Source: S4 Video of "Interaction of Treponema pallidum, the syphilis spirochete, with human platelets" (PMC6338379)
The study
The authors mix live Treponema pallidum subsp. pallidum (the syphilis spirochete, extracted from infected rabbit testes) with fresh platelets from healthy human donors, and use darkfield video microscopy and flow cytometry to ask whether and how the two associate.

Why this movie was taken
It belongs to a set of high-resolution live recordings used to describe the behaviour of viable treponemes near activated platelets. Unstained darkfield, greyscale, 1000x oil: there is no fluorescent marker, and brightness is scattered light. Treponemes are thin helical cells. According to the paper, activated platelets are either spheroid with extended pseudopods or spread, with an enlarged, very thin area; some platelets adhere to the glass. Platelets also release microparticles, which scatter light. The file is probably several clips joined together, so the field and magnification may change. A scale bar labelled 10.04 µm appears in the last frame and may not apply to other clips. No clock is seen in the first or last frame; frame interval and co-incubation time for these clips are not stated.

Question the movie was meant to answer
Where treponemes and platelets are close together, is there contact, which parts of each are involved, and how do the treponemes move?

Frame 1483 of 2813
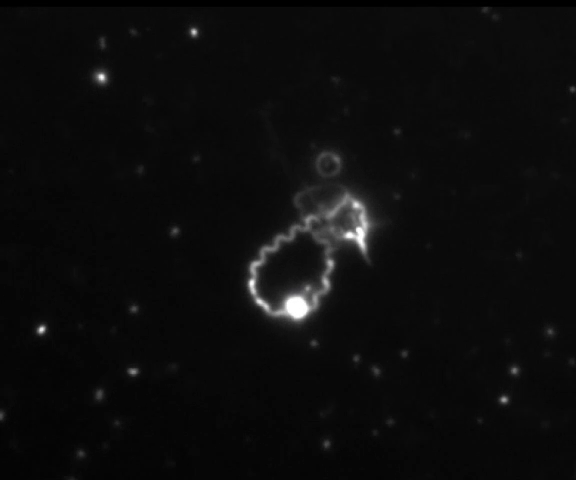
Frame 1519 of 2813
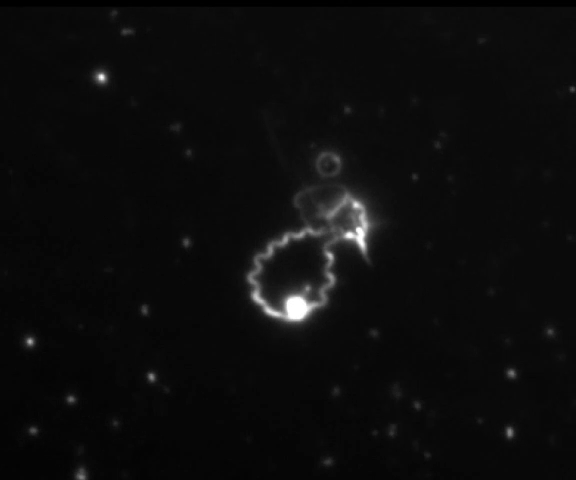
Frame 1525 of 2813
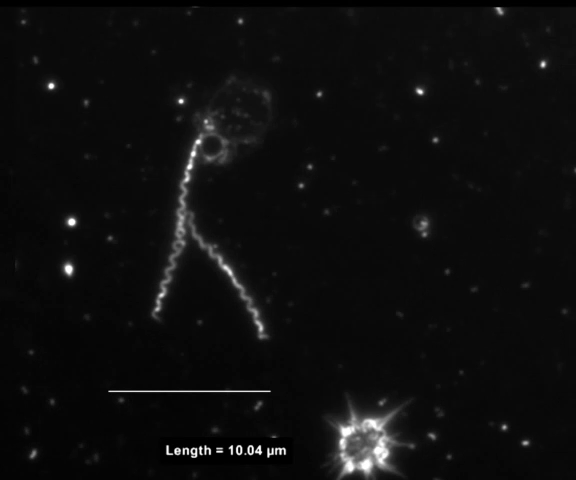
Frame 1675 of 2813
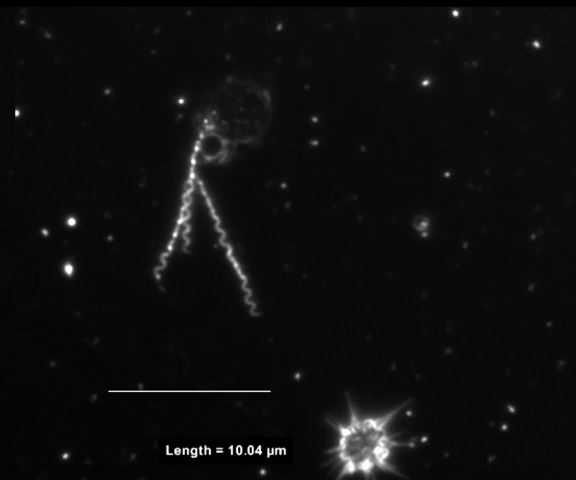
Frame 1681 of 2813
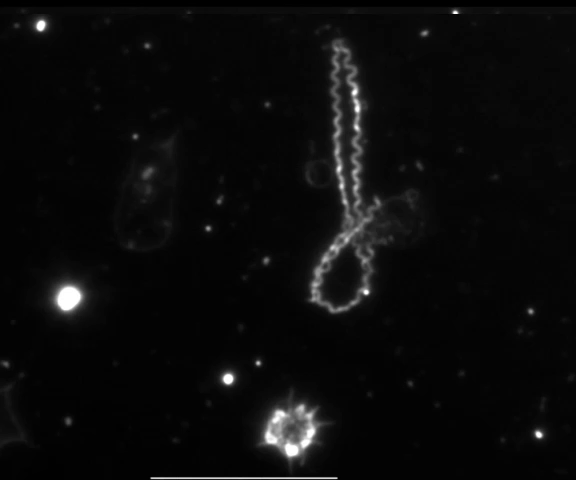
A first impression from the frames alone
A fork between treponemes climbs toward the platelet, with a fold rather than a free tip apparently leading. Seen: the fork moves toward the platelet and the stem shortens from about 5 to 2.7 µm. The two long arms' tips are also drawn up, while a third tip between them barely moves. On the contact sheet the fork rises somewhat more than the arm tips, so the overlap may be peeling apart as well as sliding. Inference: a folded cell or late-dividing pair may be driven along a platelet-held neighbour by coil-on-coil rolling, which would bring a second cell to the platelet without its own first contact. Body assignment is uncertain.

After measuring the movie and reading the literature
Folded syphilis bacterium slides up a platelet-tethered neighbour
In one recorded event, a long V-shaped syphilis bacterium (or two joined at one point) slid about 2 µm, bend first, along a second bacterium held at a platelet, while the held one stayed in place.

Three tests are missing and come first. Coil rolling could not be followed, because every fifth frame aliases the rotation; there is no two-colour label to assign strands; and no heat-killed movie tests passive pushing. The cause of the movement is therefore untested. What follows is one event in one bundle.

The movement is real. Within frames 1526-1676 a fixed dot does not drift. The fork moves 2.4±0.2 µm toward the platelet by hand marks and 1.8±0.3 µm by an automatic measure of where one strand becomes two, mostly after frame 1586. Both long tips follow, by about 2.6 and 1.5 µm. The short middle tip stays put, by hand and automatically (-0.07±0.10 µm), and so does the stem at the platelet edge.

Length conservation sorts the strands. Stem plus middle tip is a 7.3 µm cell that changes by 0.05±0.10 µm; the two long arms then form a 16-17 µm body that changes by 0.27±0.35 µm. Either other pairing makes one body shrink and its partner grow by more than 2 µm. Without hand marks, both long tips come 2.4 and 1.7 µm closer to the platelet, so neither belongs to a fixed-length cell held there. The paper's Fig 4B catches the same bundle at another moment: the tethered cell's free end is swung aside and two arms hang from a shared apex. Pure unzipping does not explain the moving tips.

Some results pull the other way. The right arm lengthens slightly (+0.29±0.15 µm), so minor peeling may accompany sliding; the tips advance unequally; the constancy of the V rests on hand marks that were not blind; and an early automatic tip tracker, contaminated by a crossing arm, gave -0.29±0.12 µm.

Whether the V is one folded body is inference: its bend is sometimes dim or gapped. A late-dividing cell fits the length, against a published mean near 10 µm, but no septum is seen. A pull toward the platelet is not supported: there is an early pause, a cell in the next clip slides past the platelet, and one leaves in S2 Video. The V is not seen to reach the platelet.

The authors class this bundle as indirect binding through another treponeme and print it twice. No passage or figure viewed reports travel along the neighbour. Crawling on host cells by T. pallidum and on surfaces by Leptospira is known. None of five other movies shows a folded example. What is left as new is modest: indirect binding was mobile, once.

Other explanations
1. Pure unzipping. Against: both long tips move closer to the platelet by 2.4 and 1.7 µm while the third tip is still. For: the right arm lengthens by about 0.3 µm, so a little peeling may accompany sliding. Alone, about 0.05.
2. Anchor is stem plus a long arm. Against: lengths change by more than 2 µm, platelet-to-tip distances, Fig 4B. It could survive only if that cell slid past its platelet contact while its partner stretched. About 0.03.
3. Two separate cells, each with an end on the anchor at the same place. For: gap at the right arm's top, single-cell arm lengths. Against: ends rise together over about 30 px; shared apex in Fig 4B. About 0.25. Sliding stays true; 'fold' would be wrong.
4. Passive push by flow. Against: platelet-edge stem and third tip stay still. Not excluded: no flow measurement, no heat-killed movie. About 0.1.
5. Directed climbing toward the platelet. Against: nearly still for the first 60 frames; in the next clip a cell slides past the platelet; one leaves in S2. One event cannot show a bias. About 0.1.
6. Drift: excluded by the fixed dot.

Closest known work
Nearest: PMC6338379 (source, opened): the same bundle, classed as indirect binding via another treponeme and printed twice. Left as new: that the second body moves along the first, bend first, with body assignment and distances.
PMC13720188 (opened, passages): T. pallidum crawls on epithelial cells back and forth, turns attributed to likely transient self-entanglement, and also attaches by one pole. Same: surface sliding and pole tethering. Differs: substrate is a host cell; no folded body on a tethered treponeme in the passages read.
PMC7225975 (review, opened, passages): Leptospira crawling on surfaces, driven by periplasmic flagella with mobile outer-membrane adhesins. Same kind of movement; species and partner differ.
PMC7419657 (abstract only): Leptospira crawling on kidney cells.
Six searches returned no treponeme-on-treponeme sliding; titles and abstracts only, so older darkfield accounts could be missed.

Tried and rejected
Threshold-notch fork tracker and path-length tracing (broke after frame 1651); right-edge fork tracker; wide-window automatic third tip (crossed by the left arm), replaced by a narrow window. Clip-6 trailing-tip tracker too noisy; its leading tip moves about 4.6±0.2 µm per 100 file frames in y, assuming its cropped bar is 10.04 µm. Coil-crest rolling not attempted because sampling aliases it. No absolute speed: frame interval unknown.

